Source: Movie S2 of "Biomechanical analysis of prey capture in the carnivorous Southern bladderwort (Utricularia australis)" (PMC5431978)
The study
The authors place single traps (bladders) of the aquatic plant Utricularia australis, on leaf fragments glued to a hollow needle, in small water-filled cuvettes with live planktonic crustaceans, Ceriodaphnia dubia, and film encounters to relate movements of the animal to movements of the trap.

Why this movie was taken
It is event 2 of 14 recorded and analysed. One trap is seen from the side through a stereo microscope, in greyscale, with no stain or fluorescent marker; a single panel. The trap has translucent flexible side walls and an entrance closed by a trapdoor carrying trigger hairs on its outer surface. Nothing is labelled in the frames, and the trap may be turned differently from the paper's figures, where entrances face left. Recorded at 10,000 frames per second (0.1 ms between frames), played at 10 per second; 177 frames, about 18 ms if none were dropped. No scale bar; for this event the paper gives an animal length of 0.41 mm and an entrance height of 0.55 mm.

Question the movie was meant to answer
How do the animal and the parts of the trap move during an encounter, when, and how fast?

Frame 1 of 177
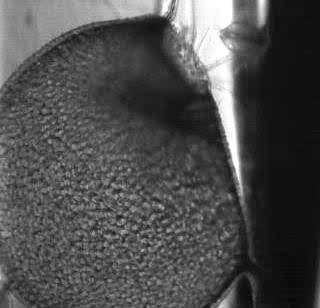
The bladder is a suction trap, probably set and waiting, with a small animal just outside its door. In Utricularia generally, glands pump water out of the lumen over minutes to hours, so pressure inside falls below that outside and the flexible side walls are drawn inward, storing elastic energy. A thin, outward-domed door resting on a threshold holds this load. When prey disturb the trigger hairs, the door buckles inward and swings open; the walls then spring outward, and water rushes in with the prey before the door recloses (PMC4717191).

Here the side wall appears as a mosaic of small cells. At the upper corner of the trap a pale, cellular, convex window spans the entrance, probably the near side rim with the closed door domed behind it; a narrow dark band just inside it may be the door's inner contour. Two straight processes, probably trigger hairs, project from the entrance: a fine upper one and a stouter lower one that reaches toward a rounded, translucent body, most likely the Ceriodaphnia, partly hidden against a dark background. No hair is clearly bent, and contact cannot be established from this frame. The side-on view also hides how far the walls are drawn in, so low internal pressure is inferred.

At 0.1 ms per frame, the film can test whether animal movement precedes door movement, how quickly the door opens and closes, and how fast the animal is carried in.

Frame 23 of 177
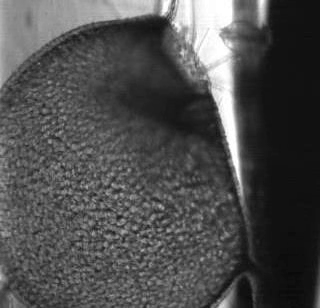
The trap is still holding its load: over these 2.2 ms the pale entrance window, the dark band just behind it that is probably the door's inner contour, and the cell mosaic of the side wall all stay in place. In other *Utricularia* recordings, a door that has finished buckling swings open in about half a millisecond (PMC4717191), so an entrance stable for this long means that the mechanism has probably not yet been tripped.

The animal also stays almost in place outside the door, wandering by only a few micrometres by published lengths. The part of it that does move is a small structure on its lower side, probably a beating limb or antenna, and it beats close to where the stout lower trigger hair ends. The hair may therefore already be touched repeatedly, but in this side view overlap and contact look the same. Neither hair changes its angle up to this frame, so any touch has not yet destabilised the door.

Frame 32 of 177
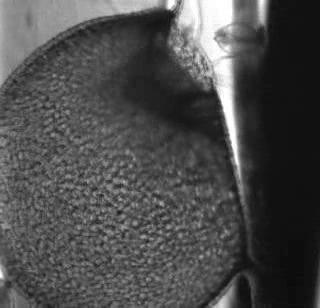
The trap has fired: its door has buckled and swung into the lumen, and suction is starting to act on the prey. The trigger hairs move first. The upper hair tilts within 0.1 ms of the last note, the lower one follows a frame later, and by 2.5 ms both swing together and lose their straight outline. In *Utricularia* the hairs converge in this way because the door beneath them is inverting its curvature (PMC4717191), so this is probably the snap-buckling. From 2.6 ms a dark front behind the entrance, probably the door's inner contour, sweeps into the lumen. It covers roughly 0.3 mm in about 0.5 ms by published lengths, or about half a metre per second, and is almost at its deepest now.

The cell mosaic and the outline begin to shift as this sweep starts, consistent with elastic walls relaxing, plus probable recoil of the trap. The animal starts toward the entrance at the same moment, 0.3 ms after the first hair moved, and accelerates from a few hundredths to about 0.1 m/s. That order points to drag by inflowing water rather than swimming. A limb or antenna was beating near the lower hair's tip beforehand, but no push on a hair is resolved, so what tripped the door stays open.

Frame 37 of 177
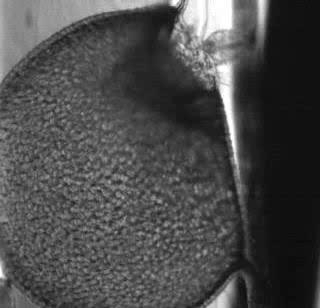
The trap is now drawing its prey in: inflowing water carries the *Ceriodaphnia* across the last gap, and within about 0.5 ms its leading end reaches the entrance and overlaps the rim. The body advances in every frame and gains speed, from about 0.1 to 0.15 m/s in the first half of the interval, with the leading end averaging about 0.2 m/s by published lengths; it also drifts toward the lower part of the entrance. A dark spot, possibly the eye, lies at the trailing end, so the animal is probably going in rear first. Smooth acceleration in that posture, without a visible power stroke, strengthens the case for suction over swimming.

The walls probably drive this flow by springing outward as they give up stored elastic energy. The cell mosaic and upper corner of the trap keep shifting, while the dark front inside the entrance stays at its deep position, consistent with a door now fully open. Near the animal's leading end, the rim's smooth outline breaks into fine folds or lines. The rim may be buckling under flow or contact, but overlapping appendages could look similar, so contact is not proven. Most of the body remains outside.

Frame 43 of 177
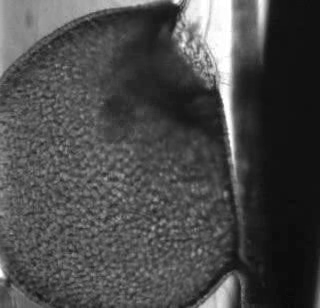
The trap captures its prey in this interval. The *Ceriodaphnia* passes the entrance plane and vanishes from the outside within about 0.4 ms of the last note, its dark-spotted trailing end and appendages disappearing last, as expected if it enters rear first. By the current frame a dark, rounded shadow, very probably its body seen through the side wall, lies deep in the lumen.

The animal accelerates sharply on the way in. Scaled by published lengths, it goes from a few tenths of a metre per second to an average of a little over 2 m/s between its last view outside and its reappearance inside, as expected when inflow converges on a narrow opening and drag overcomes the body's inertia. No swimming stroke accompanies this, and a crustacean's limbs are unlikely to produce such speed.

The rim regains its smooth outline once the animal is past, so the folds I noted were more likely overlapping appendages than buckling. The dark front behind the entrance does not come back during or just after the passage, so the door probably stays wide open. The trap outline keeps shifting slightly, consistent with continuing wall relaxation and recoil.

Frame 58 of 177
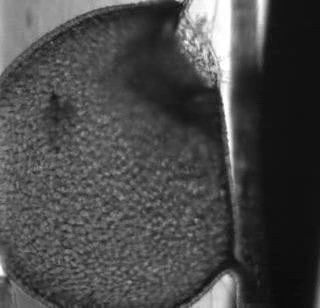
The captured *Ceriodaphnia* brakes to near rest inside the lumen, probably because the jet carrying it spreads and weakens as the walls approach their relaxed shape. Its shadow keeps moving away from the entrance, but roughly scaled by published body length, it slows from about 1 m/s to under 0.1 m/s within about 1 ms, then hardly moves. At this size, drag that pulled the animal in can stop it just as quickly in slower water; contact with a wall could also help.

The animal's shadow turns from a blurred, rounded patch into a narrower, elongated shape with a sharper dark spot at one end, possibly the eye. The body has therefore probably rotated and come closer to the near side wall.

The trap also turns slightly, its entrance and opposite lower corner shifting in opposite directions, which suggests recoil alongside wall relaxation. The dark front inside the entrance stays close to the depth it reached on opening, so the door most likely still stands open, well over a millisecond after the prey has passed.

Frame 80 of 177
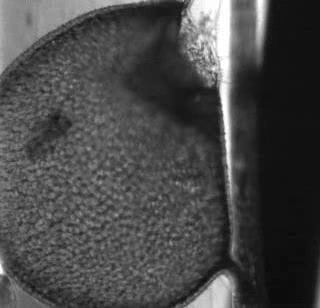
The capture passes from braking to a second, slower journey: the *Ceriodaphnia* first turns almost on the spot and is then swept toward the back wall. Its long axis swings by roughly 40 degrees, the end with the dark spot tilting toward the entrance. From about 7.3 ms the whole body starts to travel, reaching about 0.3 m/s by published body length at the current frame, with the dark-spotted end trailing. If that spot marks the head, the animal is moving rear first, which suits transport by water circulating in the lumen better than a normal swimming stroke, although no limb is resolved well enough to exclude one. In other *Utricularia*, prey often rotate and loop inside the trap away from the entrance (PMC4717191).

The trap's lower corner creeps a little further at a slowing pace, so wall relaxation and recoil are nearly spent. The door is probably starting to return: the inner border of the dark zone, steady at first, begins to draw back toward the entrance at about 6 ms and moves faster from about 7 ms, as an oblique line sweeping toward the rim. The door would swing back once the inflow no longer holds it open. No trigger hairs have re-emerged outside, so it is not yet closed.

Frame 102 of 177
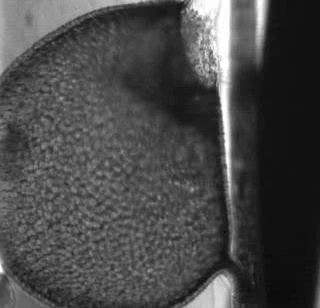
The door is swinging back while water still carries the prey. Behind the entrance, the inner border of the dark zone sweeps steadily toward the rim throughout this interval, in the reverse direction to the opening, and the pale window in front of it dims from its inner, upper part outward. The door, probably driven by its own elasticity, is therefore returning behind the rim. By published lengths it moves at only some hundredths of a metre per second, roughly ten times slower than it opened. It has not yet reached the rim, and no trigger hairs clearly reappear outside.

The captured *Ceriodaphnia* keeps travelling toward the back wall, its darkest end moving at about 0.3 m/s at first, by published body length, then slowing to well under 0.1 m/s over about 1 ms. Water still circulating in the lumen probably sweeps it along, rear first. A short process, perhaps an antenna, sticks out from its trailing end early on, but no stroke is resolved.

The body keeps turning, its axis becoming steeper as its shadow shortens and blurs. It is probably also tilting and moving deeper, away from the near side wall, although part of it may now lie outside the field. Contact with the back wall cannot be seen, and the trap outline barely moves.

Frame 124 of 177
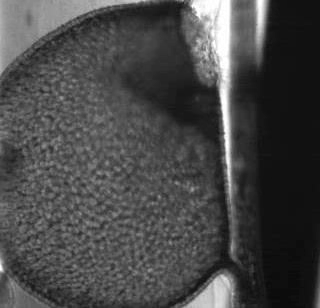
The door finishes its return swing in this interval. The dark inner border that has been drawing back reaches the rim at about 11.5 ms and merges with it, and the shading behind the entrance then stops changing, about 9 ms after the hairs first moved. As it arrives, small dark bumps push out beyond the outer margin of the pale rim, as expected if the door regains its outward dome and its outer surface and hairs come forward again. In *Utricularia* generally, a door recloses by un-buckling while its trigger hairs unfold (PMC4717191). Whether its free edge has sealed on the threshold is not visible.

The *Ceriodaphnia*'s shadow drifts along the back wall, away from the entrance side of the lumen, at only about 0.05 m/s by published body length. This slow, fairly steady drift, with no darting, fits an animal carried passively by decaying swirl; a weak limb stroke cannot be excluded. Much of the body is probably outside the field, so its posture can no longer be followed. The outline and wall mosaic hardly move, so fast elastic recoil is essentially over.

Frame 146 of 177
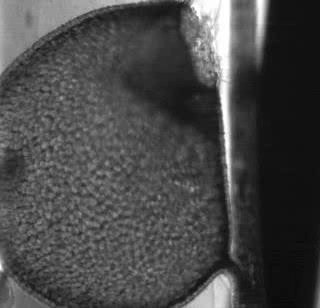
The trap is now almost still, with its door probably back behind the rim and the captured *Ceriodaphnia* barely moving. The shading behind the entrance and the brightness of the pale window stay constant, and the small adjustments of the rim texture die away within the first half-millisecond or so. The outline and wall mosaic stay almost fixed, so no further fast wall expansion is visible. That stability suggests the door has settled, although sealing cannot be seen. The fine strands across the bright gap at the rim's lower end were there before firing too, so they are probably bristles at the entrance margin and say nothing about reclosure. Near the upper part of the rim a few lines do change slightly in the gap, possibly trigger hairs still unfolding.

The animal's dark shadow continues along the back wall but also comes slightly back toward the middle of the lumen. Roughly scaled by published lengths, it averages only about 0.02 m/s, less than half the speed of the last interval. A path that curves back from the wall while slowing fits decaying swirl better than active swimming, although a weak limb stroke remains possible.

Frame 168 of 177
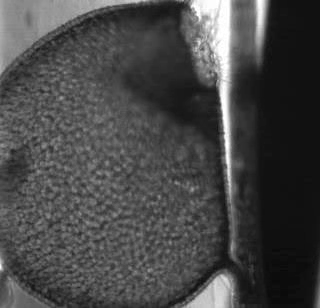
The trap has almost come to rest with its prey inside, and only fine structures in front of the entrance still move. The outline, the wall mosaic and the shading behind the rim hold still for another 2.2 ms, so neither fast elastic recovery nor further door swing remains visible. The water pumping that resets the trap takes of the order of half an hour in a related species (PMC4717191), and would not show here.

The *Ceriodaphnia*'s shadow creeps slightly farther from the back wall toward mid-lumen, at only about 0.01 m/s by published lengths. It also lengthens a little as more of the body comes into view, probably because fading swirl is turning it. No limb beat is resolved, so its condition cannot be judged.

Beside the upper rim, one or two short dark lines swing slowly outward into the bright gap, near where the upper trigger hair stood before firing. They are probably trigger hairs unfolding after the door itself has stopped, though rim folds could look similar. They have not regained their original length or angle, and the free edge of the door is hidden, so a watertight seal remains unproven.

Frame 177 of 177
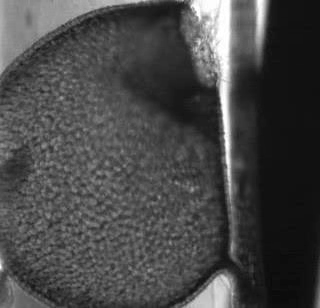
The trap ends the film at near rest with its prey inside, and only the last residual motion remains. The *Ceriodaphnia* still creeps toward mid-lumen at about one hundredth of a metre per second by published lengths, so it has hardly slowed since the last note. More of its shadow emerges, with a clearer oblique edge. Weak leftover circulation remains the likeliest cause, but a slow movement of its own cannot be excluded; no limb beat is resolved. The wall mosaic and outline stay fixed.

At the entrance nothing more changes. The dark lines beside the upper rim hold their place, so they are probably real trigger hairs or folds that have stopped moving, and no door edge is seen meeting the threshold.

The sequence is therefore clear: the hairs flipped and the door swung in, the animal was drawn in within about 1.5 ms of its first movement and stopped about as fast, and the door drifted back several milliseconds later. What triggered the door, and whether it sealed, remain unresolved.

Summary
A *Utricularia* trap stores elastic energy in its side walls. In general, glands pump water out and a thin door holds the load until it buckles, so the relaxing walls suck in water and prey.

Here the trap stayed stable until 2.2 ms. At 2.3–2.5 ms the trigger hairs flipped and converged, as happens elsewhere when the door buckles (PMC4717191). From 2.6 ms a dark front, probably the door, swept into the lumen and was nearly at its deepest by 3.1 ms. The walls and the *Ceriodaphnia* began to move as that sweep began. The animal reached the rim at about 3.6 ms, vanished from outside by 4.0 ms at a little over 2 m/s, and was deep in the lumen by 4.2 ms, probably rear first.

Inside, it slowed to near rest by 5.7 ms, turned, and then travelled to the back wall between about 7.3 and 9.7 ms, probably in decaying swirl, before creeping to the end at 17.6 ms. The dark front began to draw back at about 6 ms, moved faster from about 7 ms, and merged with the rim at about 11.5 ms, probably the door reclosing. Rapid outline changes were nearly finished by 7.9 ms. Pressure, water flow and wall bulging were inferred, not seen.

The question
Largely answered, with the door read indirectly. The animal was almost still outside (frames 1–26), was drawn to the rim (27–37), disappeared inside by 43 and braked by 58. Speeds are rough, because they rest on published lengths without a scale bar. The hairs moved 0.3 ms before the animal (frames 24 and 27), favouring suction over swimming.

For the trap, the front crossed roughly 0.3 mm in about 0.5 ms on opening (frames 27–32), about half a metre per second. The entrance stayed wide open for some 3 ms, and the return (frames 60–116) was about ten times slower. The front is probably the door's inner contour seen through the wall; its free edge was never resolved, so sealing on the threshold is unproven. The outline shifted mostly between frames 27 and 80, mixing wall relaxation with recoil. No decisive push on a hair was seen.

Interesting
1. The prey moved again after braking (frames 73–98), reaching about 0.3 m/s with its dark-spotted end, possibly the head, trailing. Recirculating water could do this and keep prey away from the still-open door; a limb stroke is possible. I am confident in the movement, but not its cause. Tracer particles, with live and dead prey compared, would test it.

2. A limb or antenna beat close to the tip of the lower trigger hair before firing (frames 1–23), yet the upper hair moved first (frame 24) and the lower one a frame later. Repeated light touch may have tripped the door, with the hairs then flipped by the buckling; a chance spontaneous firing is also possible. Confidence in the cause is low; filming from front and side at higher speed, with hairs touched one at a time, would separate these.

3. The entrance moved toward the prey's side during firing and stayed displaced to the end (frames 1, 37, 177). Wall relaxation may reshape the trap and shorten the gap, or the trap may have recoiled on its mount. I am confident of the displacement only. Firing rigidly clamped and loosely held traps, with a second view of the wall profile, would test this.

